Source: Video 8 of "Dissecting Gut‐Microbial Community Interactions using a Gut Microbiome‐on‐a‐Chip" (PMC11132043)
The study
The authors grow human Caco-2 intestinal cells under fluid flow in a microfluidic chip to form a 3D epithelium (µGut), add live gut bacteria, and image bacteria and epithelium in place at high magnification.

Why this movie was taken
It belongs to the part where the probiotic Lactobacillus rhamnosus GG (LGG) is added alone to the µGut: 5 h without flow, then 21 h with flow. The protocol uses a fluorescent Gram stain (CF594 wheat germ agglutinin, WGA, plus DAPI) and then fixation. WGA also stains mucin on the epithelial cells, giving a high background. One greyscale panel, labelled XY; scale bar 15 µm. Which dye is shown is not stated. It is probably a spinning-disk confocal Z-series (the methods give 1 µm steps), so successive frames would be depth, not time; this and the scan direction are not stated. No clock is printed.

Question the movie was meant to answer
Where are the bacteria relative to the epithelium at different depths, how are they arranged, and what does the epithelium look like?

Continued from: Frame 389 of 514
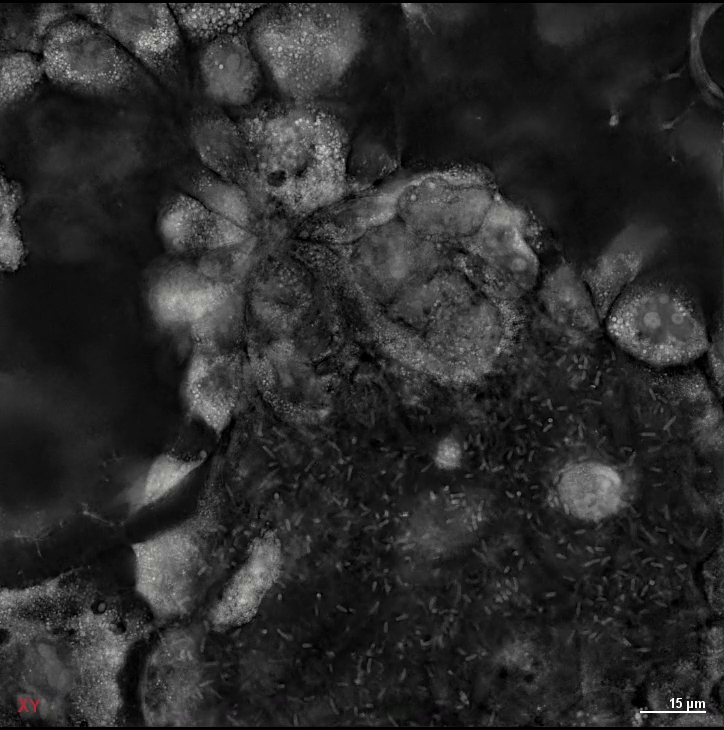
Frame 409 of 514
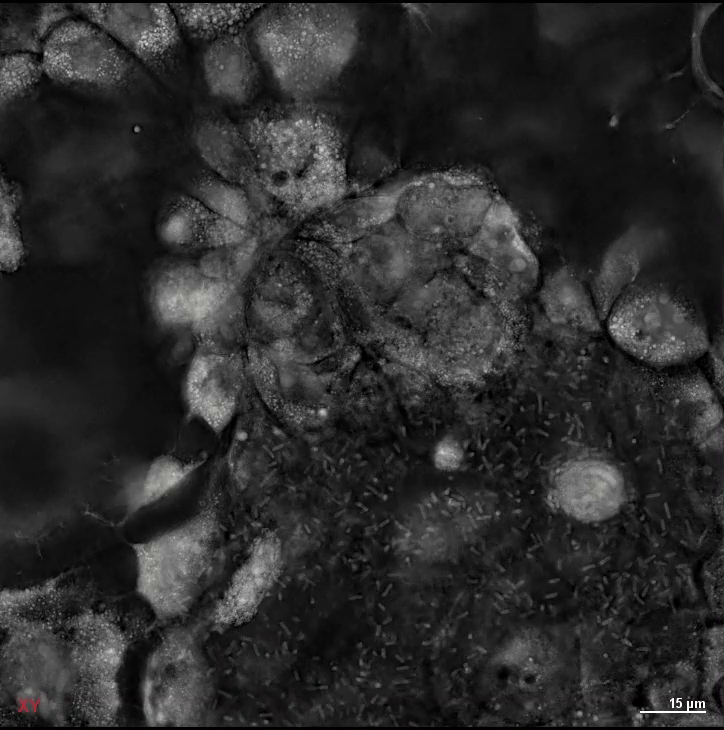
The bacteria remain loose in the middle of the open space, where a quarter to a third of the bright rods stay in place across each of three abrupt steps, and are better held toward the cells. Over the large hazy patch among the rods, about seven in ten bright points stay. Orientations stay mixed, no dense biofilm appears, and the cleft beside the wedge-shaped cell shows no clear rods.

The stationary µGut now seems cut toward the end of the rounded cell's nucleus. Its large presumed nucleolus begins to fade while granules spread over the formerly dimmer centre. That body, about 4 µm wide, has stayed clear through some 14 planes; if it is roughly round, each step is only about 0.3 µm deep, which is why cell granules last through several planes. Beside and below the folded mass, granule-lined cells gain sharper borders that curve around one another, strengthening the idea of a multicellular fold, though not of a shared lumen. Lower among the bacteria, a hazy area resolves into a cell-like body with two dark vacuoles, perhaps another cell at this depth.

The textured body widens to about 18 µm and regains small marginal bumps. In the last step a bright spot appears by the wedge-shaped cell's tip. Another sharpens in the rod-poor gap, probably the wandering particle back in focus.

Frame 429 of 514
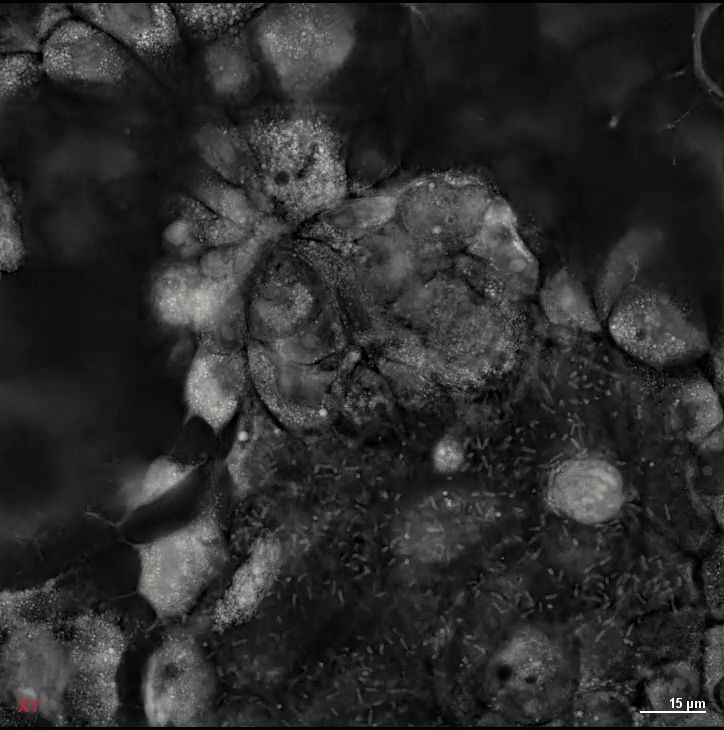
The bacteria now appear to lie over an epithelial floor as well as beside the folds. In two abrupt steps most rods in the middle of the pocket move on, but around seven in ten bright points over the emerging cells and around the textured body stay, as expected if a surface or its mucus holds rods there. The vacuolated body among them gains a rounded outline about 20–25 µm across, and granular, bordered patches emerge near it. Rods look sparser over these emerging cells but remain plentiful nearer the folded mass, as expected if the plane is reaching a sloping cell surface. The open space is therefore more likely a lumen-facing pocket lined by µGut cells, although no apical marker confirms this.

The rest of the µGut stays in place. A granule-filled lobe sharpens where the folded mass meets the bacteria, and a cell bordering the pocket shows a dimmer centre, probably its nucleus. The cleft still shows no clear rods.

The bright spot in the rod-poor gap fades and shifts, as the same wandering particle leaving focus would, while those near the wedge-shaped cell's tip persist.

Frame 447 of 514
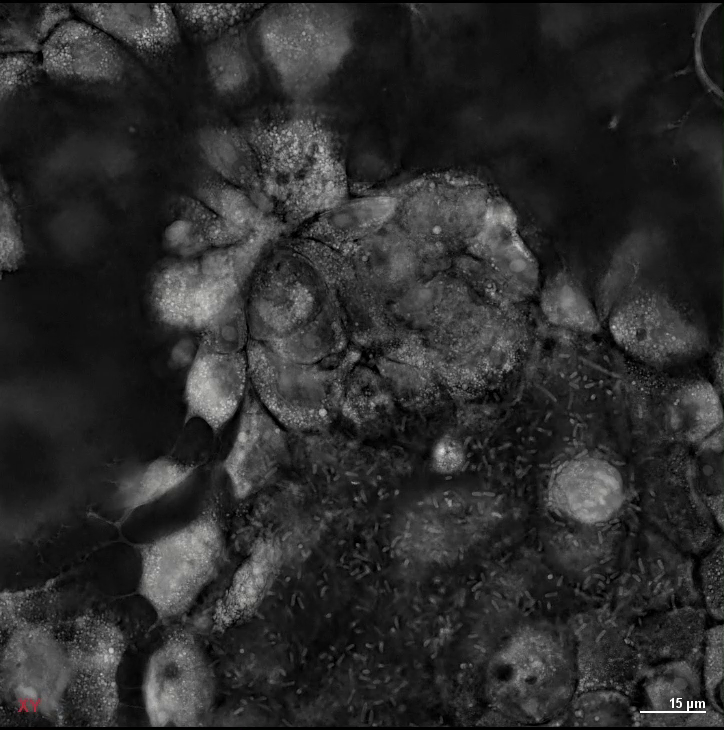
The µGut floor beneath the bacteria becomes easier to recognise as epithelium, and bacteria near it are held. In one abrupt step, with the view steady before and after, the vacuolated cell and its granular neighbours in the lower part of the pocket gain sharper shared borders, as closely apposed cells would. This supports a pocket lined by epithelium, though no junction or apical marker confirms it. Rods in the middle of the pocket mostly move on in the same step, but about eight in ten bright points over the hazy oval patch and around the textured body keep their places. Because the step is the same for both, the difference must lie in the bacteria: those near cells are probably bound, caught in mucus or settled, while the others are free. Longer thin lines near the folded mass could be end-to-end bacterial chains or mucus strands.

Within the fold, a small round body sharpens in one cell and an oval one in a slender cell above it, probably nuclei or nucleoli. A tapered cell beside the cleft also becomes better outlined as the bright spot above it fades, so that spot was probably shallow in depth or loose. The cleft still shows no clear rods.

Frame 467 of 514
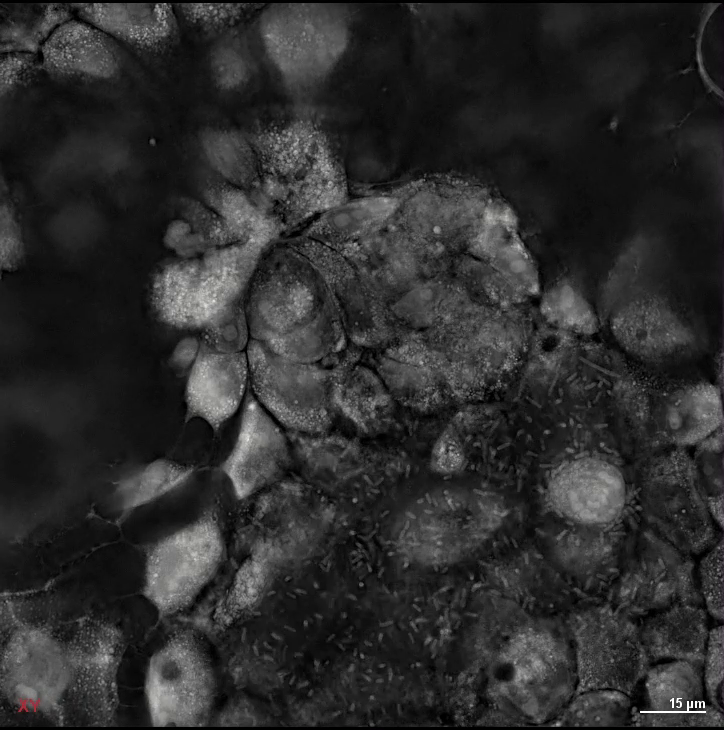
The µGut floor now appears beneath the centre of the pocket, and bacteria lying over it are clearly held. Through three abrupt steps a hazy patch gains the outline of an oval cell about 25 µm long, and the same rods can be recognised across it: over nine in ten bright points stay in each of the last two steps. Away from the cells, in the pocket's open middle, fewer than half stay. The rods over the cell are sharp, so they probably lie on or just above its surface, although an optical section this thick cannot rule out bacteria inside it. Rods around the textured oval body also stay, about eight to nine in ten, so real attachment, by binding or through mucus, is now more likely than mere crowding, without being proven.

In the stationary fold, curved cell borders sharpen and a narrow dark slit widens where the tapered cells converge. It could be a small lumen or simply an intercellular gap. The granular fragment below the fold becomes a teardrop, probably a bleb or shed cell cut at another depth.

Thin strands crossing the rod-poor space become clearer near the wedge-shaped cell, perhaps cell processes or retraction fibres. That space still shows no clear rods.

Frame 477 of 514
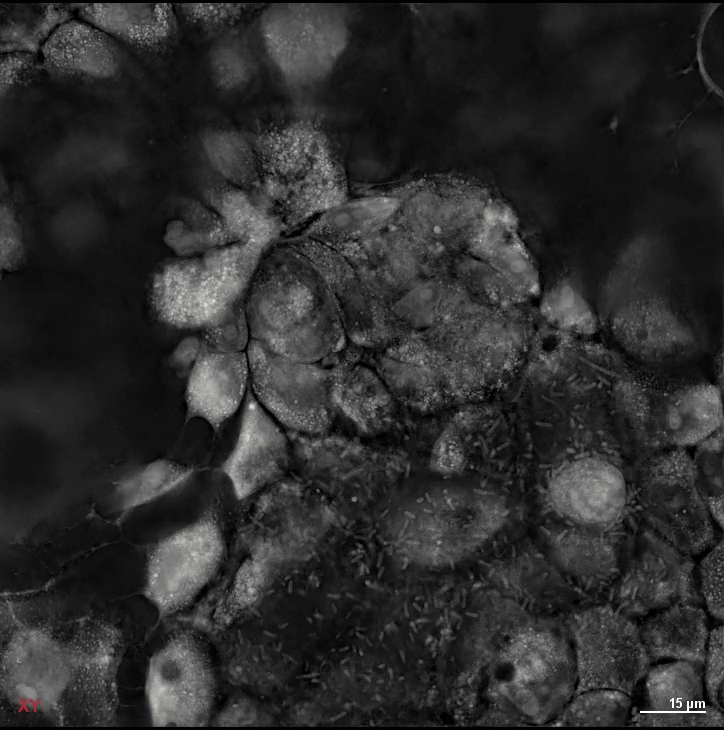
The bacteria over the µGut floor hold their places while others nearby move on. The scene is steady for nearly the whole interval, then one abrupt step comes. About 95% of bright points over the oval floor cell and around the textured body stay through it, against fewer than half in the pocket's open middle. Loose and held bacteria therefore coexist at one depth, separated by how close they lie to a cell. Between the folded mass and the textured body the rods become fewer and fainter. They remain plentiful around the oval cell and lower in the pocket, so the floor is probably uneven rather than the bacteria being cleared.

The floor cell gains a fuller outline, with the same rods still across it, and the cell below the textured body broadens. The long thin lines near the fold largely persist, so they may be mucus strands or held chains, and are less likely to be drifting rods.

In the rod-poor space a small bright spot dims almost in place, probably the wandering particle leaving focus; no clear rods appear there.

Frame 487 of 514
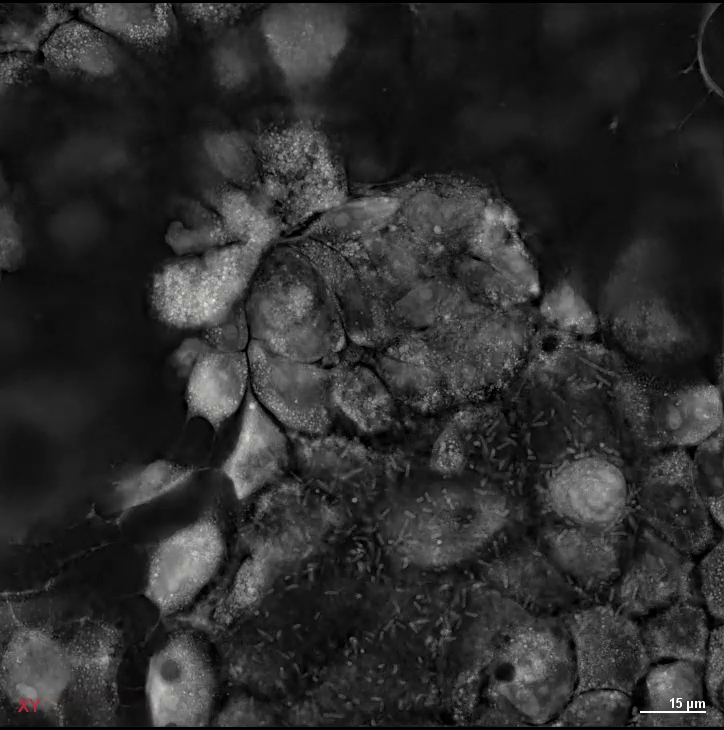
The bacteria over the pocket floor stay put through another step, so attachment or trapping at the cell surface is again the better reading. The scene holds steady until one abrupt step near the end. Around nine in ten bright points over the oval floor cell and around the textured body are unchanged, while in the pocket's open middle more than half of the rods are replaced and the µGut stays in place. Distinct rods are again visible between the folded mass and the textured body, so the thinner patch there was more likely local unevenness, or rods out of focus, than a cell surface.

The ring around the textured body keeps its rods, and the body's section barely changes. Free rods crowding an obstacle would be expected to shuffle as those in the open do, so being held, perhaps through mucus or surface glycoproteins, is likelier. The long lines near the fold also persist, fitting strands or held chains.

The floor cells keep their borders and vacuoles, and the cleft and rod-poor space still show no clear bacteria.

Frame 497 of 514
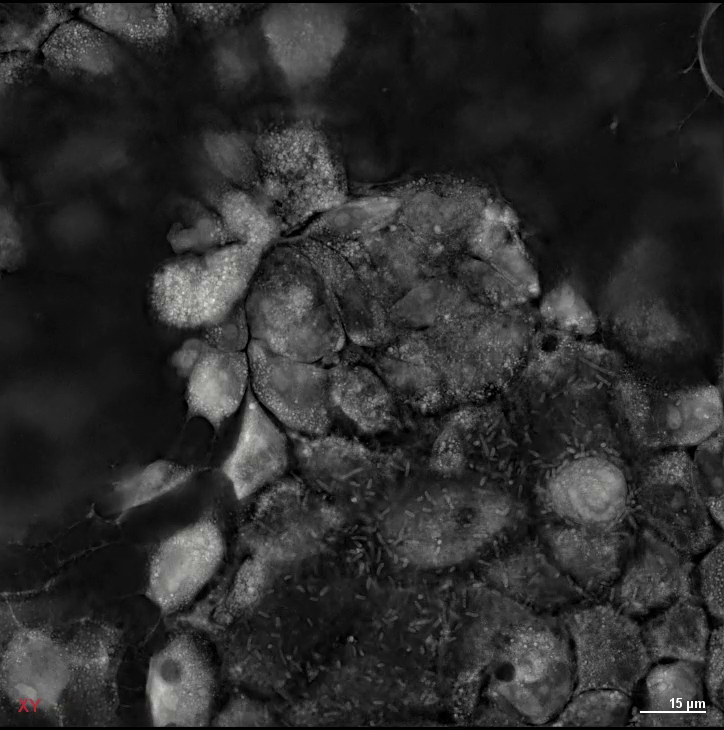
The bacteria lie close over a floor cell whose edges are coming into focus, and some have settled in a dip between cells. The scene is steady until one abrupt step at the end. The same rods remain over the oval floor cell, which gains a more continuous lower border, so the plane is probably approaching its upper surface or cutting its upper part. In the open middle of the pocket more than half of the rods are replaced.

Just beside this cell, a dense group of rods in a small dark patch stays at the same site, with about nine in ten of its bright points unchanged. A crevice between neighbouring floor cells could collect bacteria this way, sheltered from flow, wedged together or held in mucus; local division is also possible, but none is seen.

The ring around the textured body persists with its rods in place. In the rod-poor space, fine strands look more branched, which favours cell processes or retraction fibres, though mucus remains possible. Clear rods are still absent there.

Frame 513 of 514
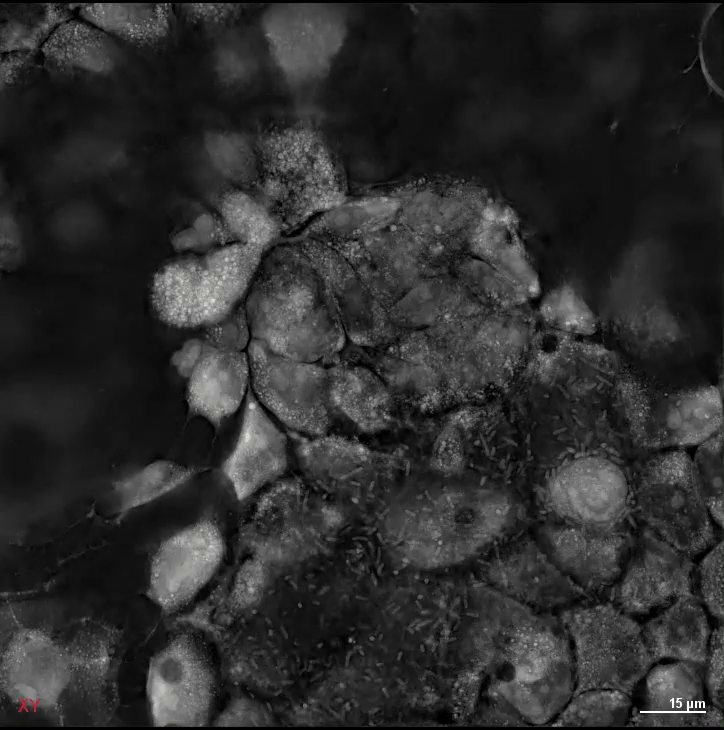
The bacteria stay over the pocket floor to the end of the movie, which never reaches a plane clear of them. An abrupt step comes midway. The µGut holds its place and so do about nine in ten bright points over the oval floor cell, in the crevice and around the textured body, while about four in ten rods in the pocket's open middle are replaced. The oval cell becomes better defined and its dark spot sharpens to about 4–5 µm, probably a vacuole, so the plane now seems to pass into the cell. Rods still appear over it; they may lie just above its surface, and uptake is not shown.

In the crevice beside that cell, the dense rods form a curved, nested arrangement, as crowding in a rounded hollow could produce. Their persistence makes local retention or growth plausible.

Overall, the bacteria form two populations: loose rods in the open pocket, and rods held on or beside an uneven epithelium, with local clusters. What holds them is not shown. Clear rods remain absent beyond the fold, consistent with separate compartments, but barrier function is not demonstrated.

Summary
The µGut is a folded human Caco-2 epithelium that shares its surface with rod-shaped bacteria. The opening title calls the movie 'Real-time live imaging of the live µGut-bacteria interface' and names neither species nor dye. Lactobacillus rhamnosus GG (LGG) is only a candidate, because another movie of the paper carries the LGG title; the 26 h co-culture, WGA stain and fixation cannot be assumed here. No clock is printed. About 31 pictures are shown, each held for about ten frames except the second, which is held longer for labels. Cell organelles change smoothly from one to the next, as in a depth series with steps of roughly 0.3 µm (about 10 µm in all), but time passes too. At frames 155–331, only about one or two in ten rods in the middle of the open space stay put at each step, while nearly all cell granules do, so most of those bacteria are loose. From frame 429, bordered cells emerge beneath them. At 457–513 over nine in ten bright points on the oval floor cell stay, although fewer than half do in the open middle for most of that time. The bacteria thus split into free and held populations in what is probably a lumen-facing pocket. Growth and any effect on the cells are not shown.

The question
The movie answers this fairly well. Bacteria lie beside the folds (155–351) and then close over floor cells (447–513), mostly as separate rods of mixed orientation without a dense biofilm. Local groups sit in the open space (155–331), in a crevice (477–513) and around a rounded body (447–513). Most of those in the open move, and those near cells are mostly held. The epithelium is uneven: granular, closely bordered cells, a multicellular fold, vacuolated cells and rounded bodies, some perhaps shed (351, 447, 513). A few rods enter the cleft beside the wedge-shaped cell (155–260), but none is clear in the space beyond. Species, dye, true depth and time scales, apical identity, and whether held rods are bound, caught in mucus or inside cells remain unresolved; side views and membrane, mucus and bacterial markers are needed.

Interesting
First, closeness to a cell seems to decide whether a bacterium stays. At the same step, about 95% of bright points over the oval floor cell are unchanged against about 45% in the open middle (457–497). I am sure of the difference, though cell granules add to the first count, and unsure of the cause: pilus or surface binding, mucus, or settling. If the rods are LGG, its mucus-binding SpaC pili (PMC5038030) are an obvious candidate. Compare pilus-deficient bacteria and inert rod-sized particles at one fixed depth, imaged over time.

Second, the textured, rounded body carries a ring of held rods (447–513), and earlier its lobes swell and vanish within a few small steps (253–389). It may be a shedding cell that is blebbing while bacteria attach to it. I am fairly sure the ring is held, moderately sure of live blebbing. Test with a cell-death marker in a single-plane time-lapse.

Third, clear rods are absent beyond the fold, where branched strands extend from cells (447–513), yet a bright particle, probably one and the same, wanders nearly 20 µm in a dark gap among the packed cells over the movie. That gap is therefore probably fluid-filled, so bacteria may be kept out of it rather than merely hidden. I am moderately sure of the absence of rods and unsure of a barrier. Test with ZO-1, actin and basement-membrane staining, and a luminal dextran tracer.

